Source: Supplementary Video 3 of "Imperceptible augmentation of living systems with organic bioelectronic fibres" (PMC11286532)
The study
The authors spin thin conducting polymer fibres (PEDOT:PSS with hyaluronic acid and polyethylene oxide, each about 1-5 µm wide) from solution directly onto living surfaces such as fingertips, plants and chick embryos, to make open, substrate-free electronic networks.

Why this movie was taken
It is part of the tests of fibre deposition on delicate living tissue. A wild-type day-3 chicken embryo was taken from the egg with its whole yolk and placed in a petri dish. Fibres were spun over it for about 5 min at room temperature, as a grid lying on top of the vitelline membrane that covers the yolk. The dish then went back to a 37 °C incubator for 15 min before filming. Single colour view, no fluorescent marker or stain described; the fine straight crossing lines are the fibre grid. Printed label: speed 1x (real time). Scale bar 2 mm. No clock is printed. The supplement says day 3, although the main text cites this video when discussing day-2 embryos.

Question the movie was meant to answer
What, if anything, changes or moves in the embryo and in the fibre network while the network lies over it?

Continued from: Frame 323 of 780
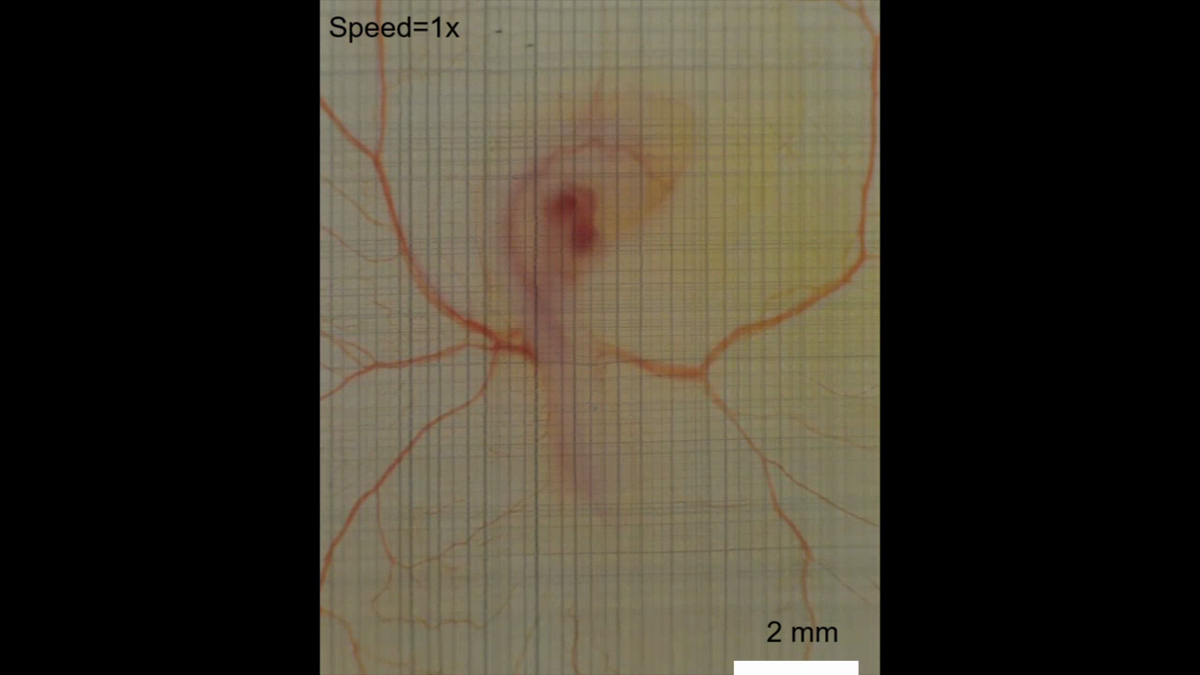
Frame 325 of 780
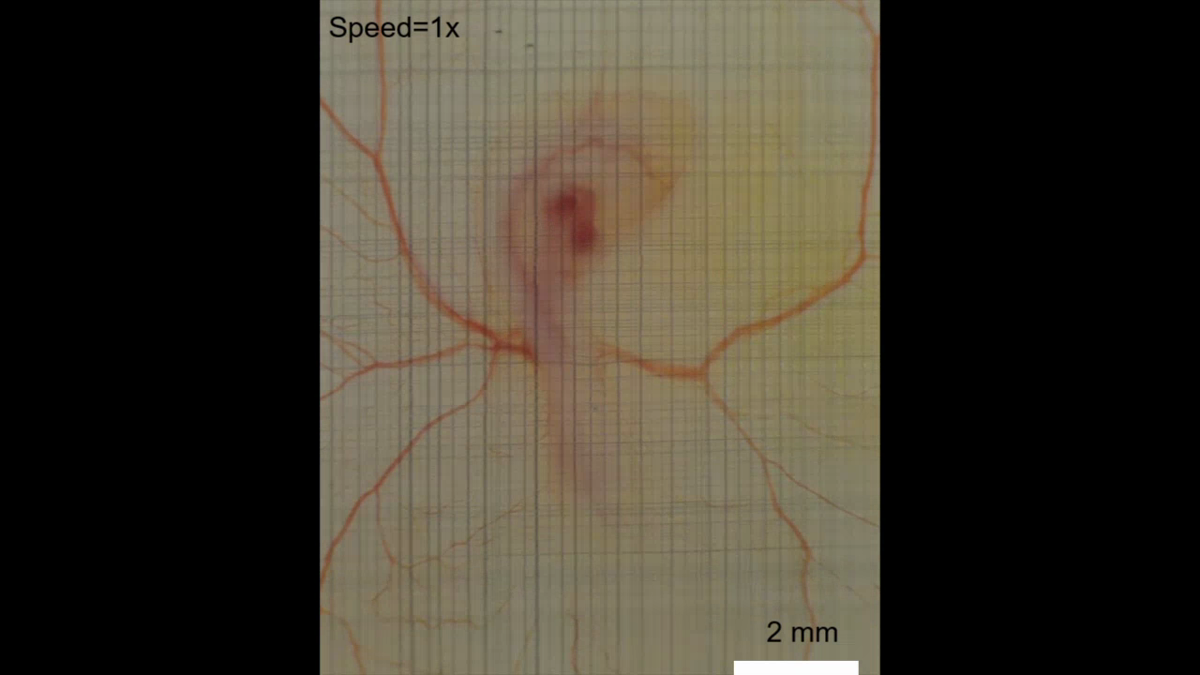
The heart remains in diastole, and nothing biological visibly changes over these two frames. Both lobes and the joining limb keep their blood, and the lower lobe, provisionally ventricle, shows no narrowing or paling that would mark a third ejection. With an earlier emptying and early refill taking about 18 frames, this step is too short to add much about the rhythm; the next beat is still not due until about frame 380-390 if the interval repeats.

The small vessel over the head and the finest yolk sac branches look fainter, but the fibres soften and the whole view brightens at the same moment, so this is an image change rather than vessels narrowing or emptying. It is only about a third as large as the head vessel's darkening at the second beat, so it does not undo that vessel's link to the heartbeat. The large vitelline vessels keep their calibre, and the grid stays in register.

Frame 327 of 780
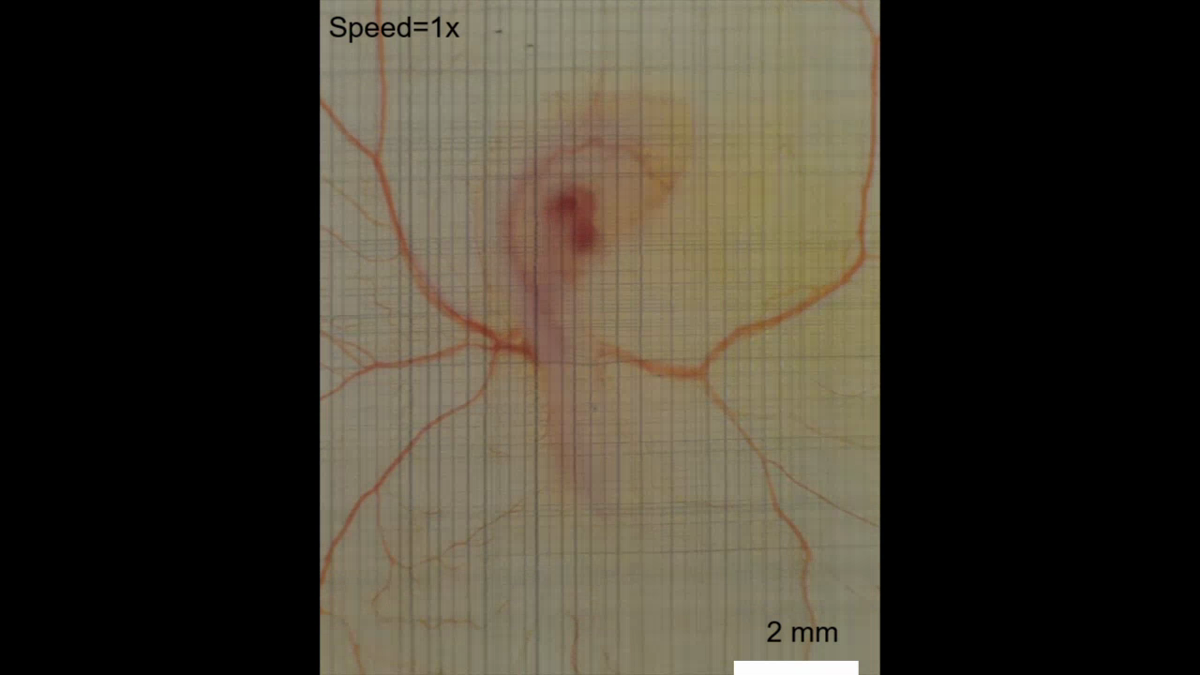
The heart is still resting in diastole, and no biological change stands out over these two frames. Both lobes and the limb joining them remain full. The boundary between the lobes looks a little smoother, but the lower one, provisionally ventricle, has not narrowed or paled as it did at the start of each ejection. About 70 frames have passed since the second emptying began, so continued quiet still fits the earlier interval of 125-130 frames and cannot yet show whether the rhythm is regular.

The vitelline vessel on the yolk-rich side keeps its calibre, branching and blood content out to its bend, with no visible pulse. Small differences in the finest branches are no larger than the frame-to-frame variation in sharpness, so they say nothing about perfusion. The grid keeps its spacing over both embryo and vessels.

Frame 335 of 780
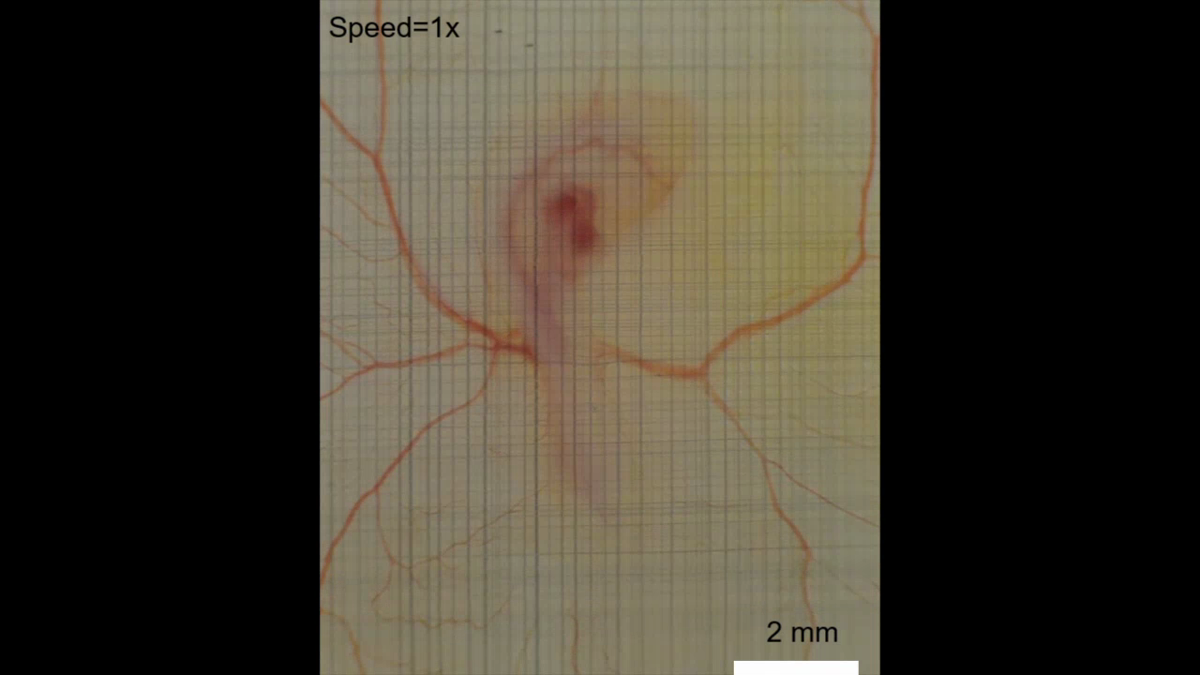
The heart stays in diastole, still awaiting its third beat. Both lobes and the joining limb keep their blood, and the lower lobe, provisionally ventricle, neither narrows nor pales across these eight frames. A new ejection should have begun to show over such a span, since the second one drained that lobe in roughly ten frames. About 75-80 frames have passed since that emptying began, so the quiet still fits the earlier interval of 125-130 frames without testing its regularity.

The tail end of the trunk looks slightly broader and more curved away from the body axis in the later frames. A weak trunk movement or slight settling of the embryo is possible, but the soft outline there also varies with image sharpness, so I would not call it a twitch. The vitelline vessels keep their calibre, and the grid over the trunk and heart stays straight and in register.

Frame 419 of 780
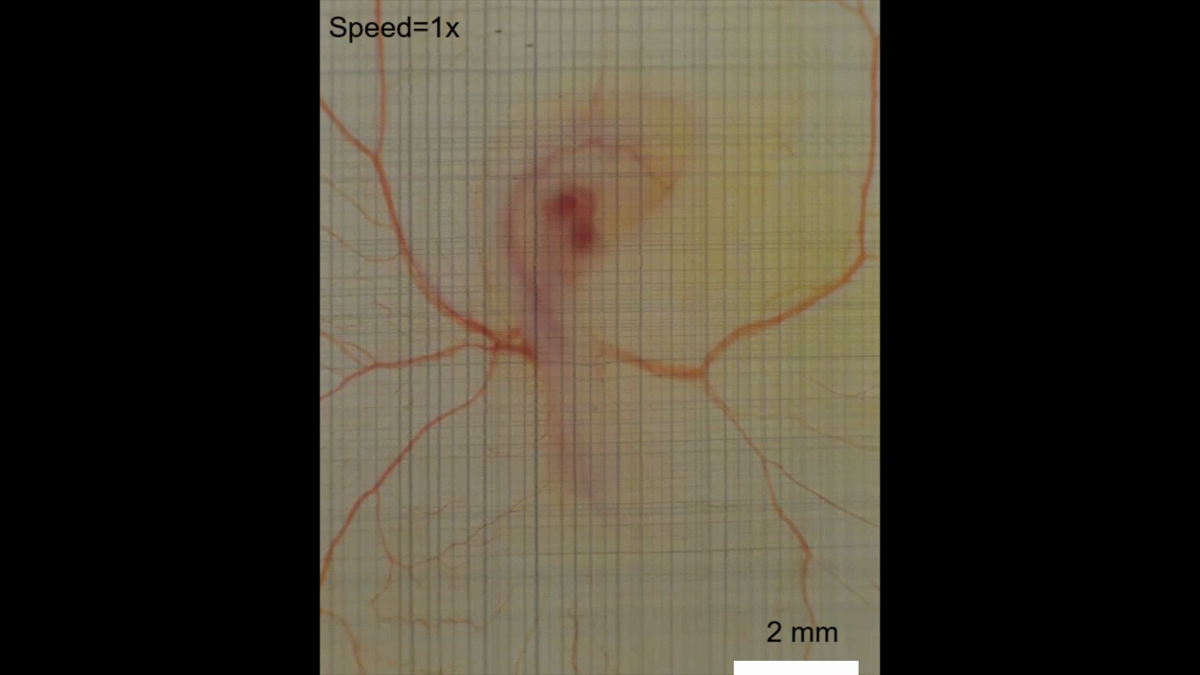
The heart completes its third beat on schedule, so its slow rhythm now looks regular. Both lobes stay full until about frame 371. The upper lobe, provisionally atrium, pales slightly from about 373; the lower lobe, provisionally ventricle, starts to empty near 376, is a faint patch from about 385 to 391, clearly refilled by 405 and little changed after that. The upper lobe regains a compact dark core during the ejection, and the joining limb pales last, around 395-400, suggesting that contraction passes from atrium to ventricle to outflow tract. The gap since the second beat is about 122 frames, close to the first. Two matching gaps favour steady, slow pacemaker firing over occasional arrest, with cooling still the likely but untested cause.

The looped vessel beside the trunk again darkens with the beat, from about 373 and so before the ventricle empties, stays dark until about 393, then fades towards rest. Its start coincides with the upper lobe's paling, which fits back-pressure in a vein as the atrium contracts better than an arterial pulse; slight movement of the embryo is not excluded. The grid stays in register throughout.

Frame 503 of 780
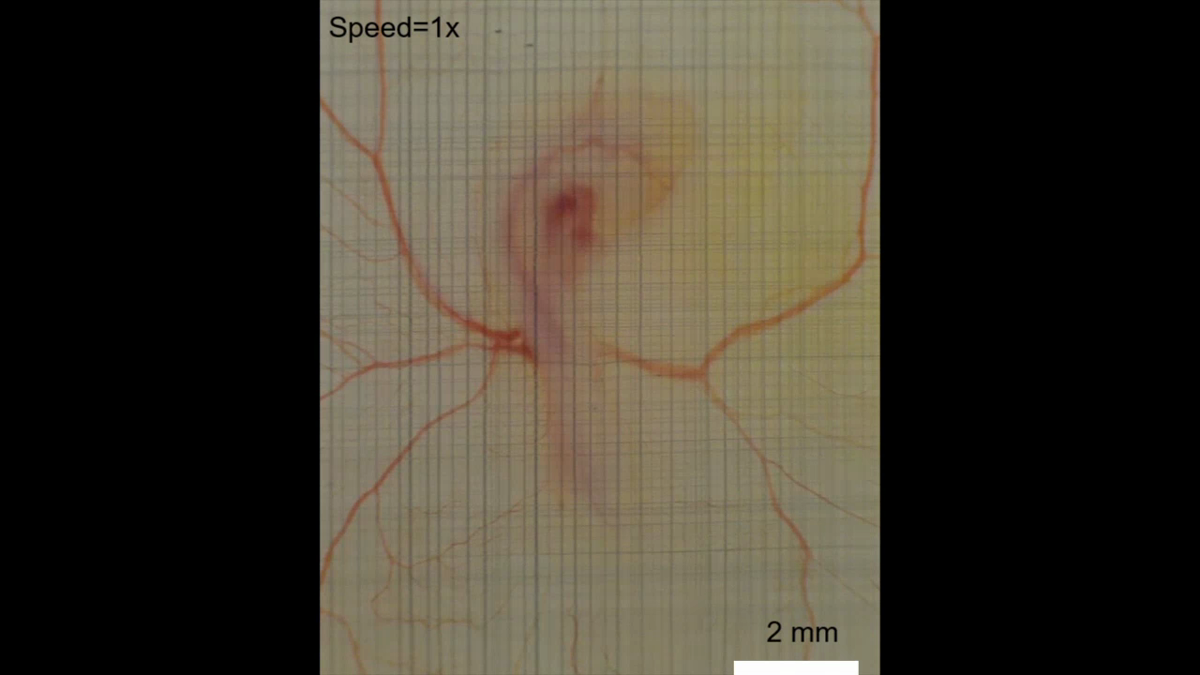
The heart rests for most of this interval, then begins a fourth ejection. Both lobes stay blood-filled until about frame 495. The upper lobe, provisionally atrium, then pales slightly, most at 499-501, and the lower lobe, provisionally ventricle, starts to empty near 498; at 503 it is small and pale, roughly two-thirds of the way through its loss of blood. Onset near 498 puts this gap at about 122 frames, matching the earlier ones. Slow, regular pacemaker firing therefore still fits, with no sign of progressive slowing. No upper-lobe paling appears during the rest, so there is no hint of atrial beats failing to reach the ventricle.

The looped vessel beside the trunk is pale and steady during rest, then darkens abruptly from about 497, alongside the upper lobe and just ahead of the ventricle. The opposite vitelline vessel barely changes, which favours a local gain of red cells, or that segment being lifted nearer the surface, over a general image change. The small vessel over the head also sharpens again, supporting its link to the beat. The grid stays in register.

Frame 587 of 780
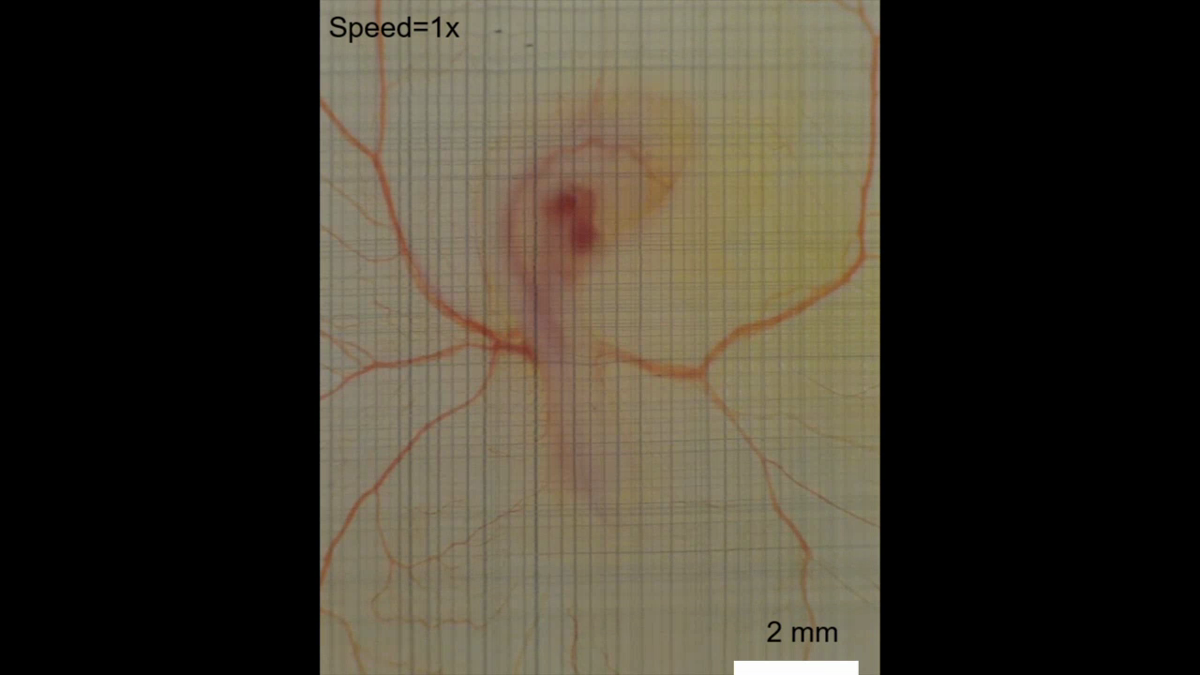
The heart finishes emptying in its fourth beat, refills and then returns to its long diastolic rest. The lower lobe, provisionally ventricle, is small and pale at frame 503, loses still more blood until about 511-513, is clearly refilling by 517 and is a broad dense pool by 531-545, with little change afterwards. The upper lobe, provisionally atrium, gathers a compact core while the ventricle is empty, and this loosens as the ventricle fills, again consistent with blood moving downstream. The joining limb pales most around 520, after the ventricle, as outflow tract should. Four beats with the same quick refill and plateau suggest that relaxation is not deteriorating under the fibres. At 587, about 90 frames have passed since emptying began, so the absence of a fifth beat is still expected.

The looped vessel beside the trunk stays dark at 517, when the ventricle is already filling, then pales over about 15-30 frames, and the small head vessel fades over a similar period. This lag behind the heart fits red cells draining gradually from a vein after back-pressure; slow settling of the embryo is not excluded. The grid stays straight and in register throughout.

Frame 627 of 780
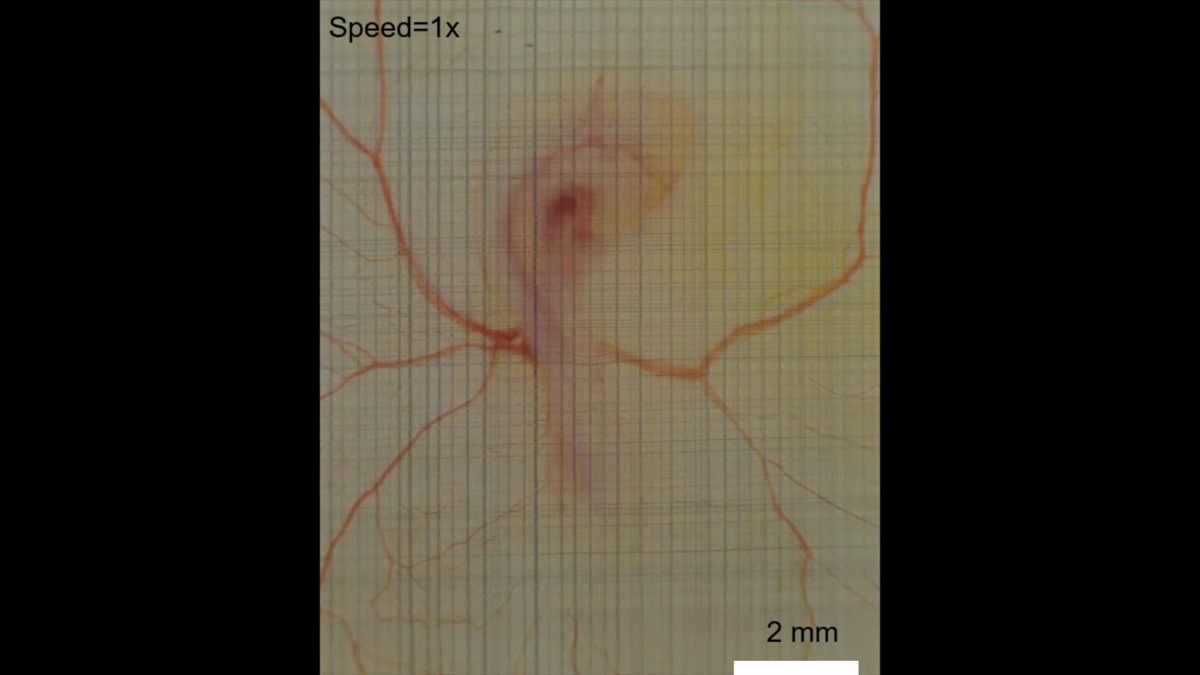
The heart rests, then ejects for a fifth time, so its slow pacing under the fibres persists. Both lobes stay full through frame 613. The upper lobe, provisionally atrium, then pales, most at 617-621, and a faint band running from it towards the trunk, probably the venous inflow, begins to pale too. The lower one, provisionally ventricle, starts to empty near 618 and is only a faint patch by 627, when the upper lobe has regained a dense, elongated core. The gap is about 120 frames, matching the earlier ones and giving no sign of a drift in rate.

The looped vessel beside the trunk starts to darken at about 615-617 and is strongly dark by 620, when the ventricle is only partly empty. Its rise is thus abrupt, begins with the upper lobe's paling, and leads the ventricle by a few frames. Back-pressure from contracting atrium and inflow is therefore the better explanation. Fine vessels over the head and near the tail also become clearer, so filling of superficial vessels or slight lifting of the whole embryo could contribute. The grid stays straight and in register.

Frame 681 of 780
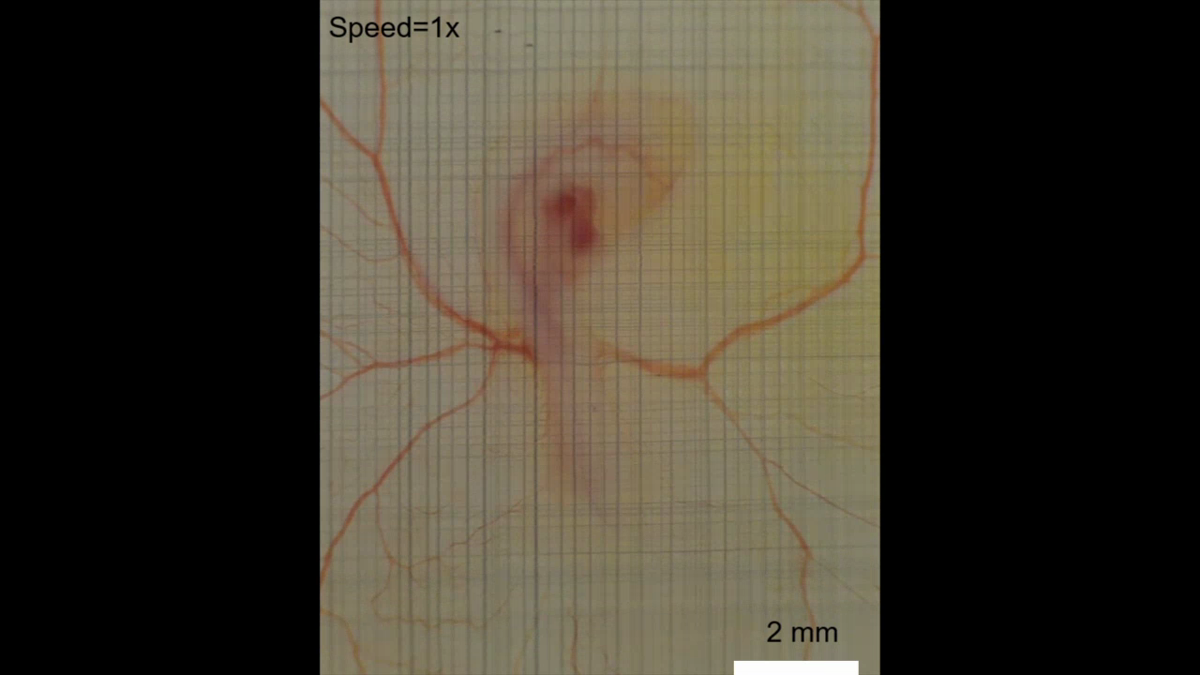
The heart finishes its fifth beat by relaxing and refilling, then settles into another diastolic rest. The lower lobe, provisionally ventricle, is a faint patch at frame 627 and palest at about 631-633, a distinct blood-rich spot by 637, dense by about 645-654, and then steady. The joining limb pales as the ventricle begins to refill, around 640, again as an outflow tract contracting last would do, and the upper lobe's dark core shrinks and lightens soon after, suggesting that blood passes downstream. Across five beats, onsets average about 122 frames apart, so the sixth would be due near frame 740.

The looped vessel beside the trunk is still dark at 636, pales mainly by 654, and fades further by 681; the fine head vessel fades too. A fast rise and slow decay alone could also suit an arterial pulse running off into yolk sac capillaries, but the loop's darkening began before the ventricle ejected, so a vein filled by back-pressure and then draining into the relaxed heart fits better. Settling of the embryo remains possible. The grid stays straight and in place.

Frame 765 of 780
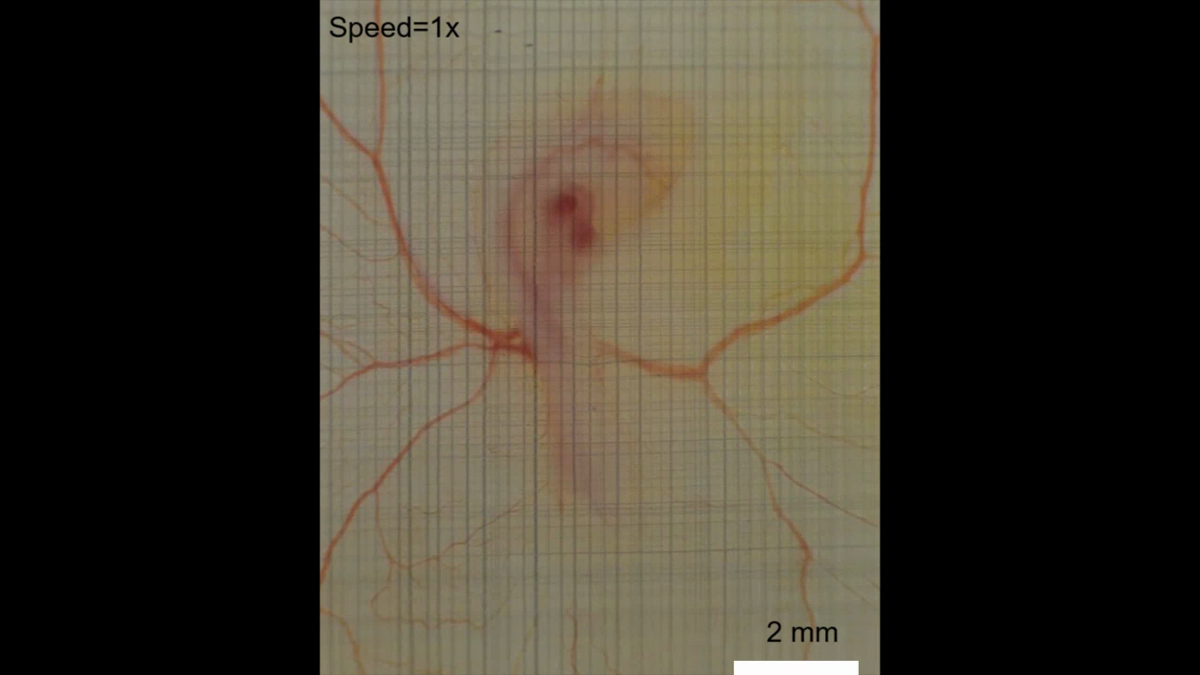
The heart ejects for a sixth time and begins to refill, so its slow rhythm holds to nearly the end of the recording. Both lobes stay full until about frame 735. The upper lobe, provisionally atrium, then pales, most at 741, as the lower lobe, provisionally ventricle, starts to empty near 740. By 751 the ventricle is only a faint patch beside a dense upper core, and by 765 it is a distinct blood-rich spot again. Onset fits the prediction; the five intervals average about 122 frames, or roughly 12-15 beats per minute at an assumed 25-30 frames per second. Every ventricular emptying has followed an upper-lobe paling, and none of those palings has lacked an ejection, so the heart seems to conduct each slow beat. That favours a slowed pacemaker, probably a cooled one, over failing conduction or muscle.

The looped vessel beside the trunk is beginning to darken at 737, is strongly dark at 751 and still dark at 765 as the ventricle refills, while the opposite vitelline vessel barely changes. Venous back-pressure remains the best fit, since the change starts with the upper lobe; slight lifting is not excluded. The grid stays straight and in register, so the beat neither visibly displaces it nor is visibly stopped by it.

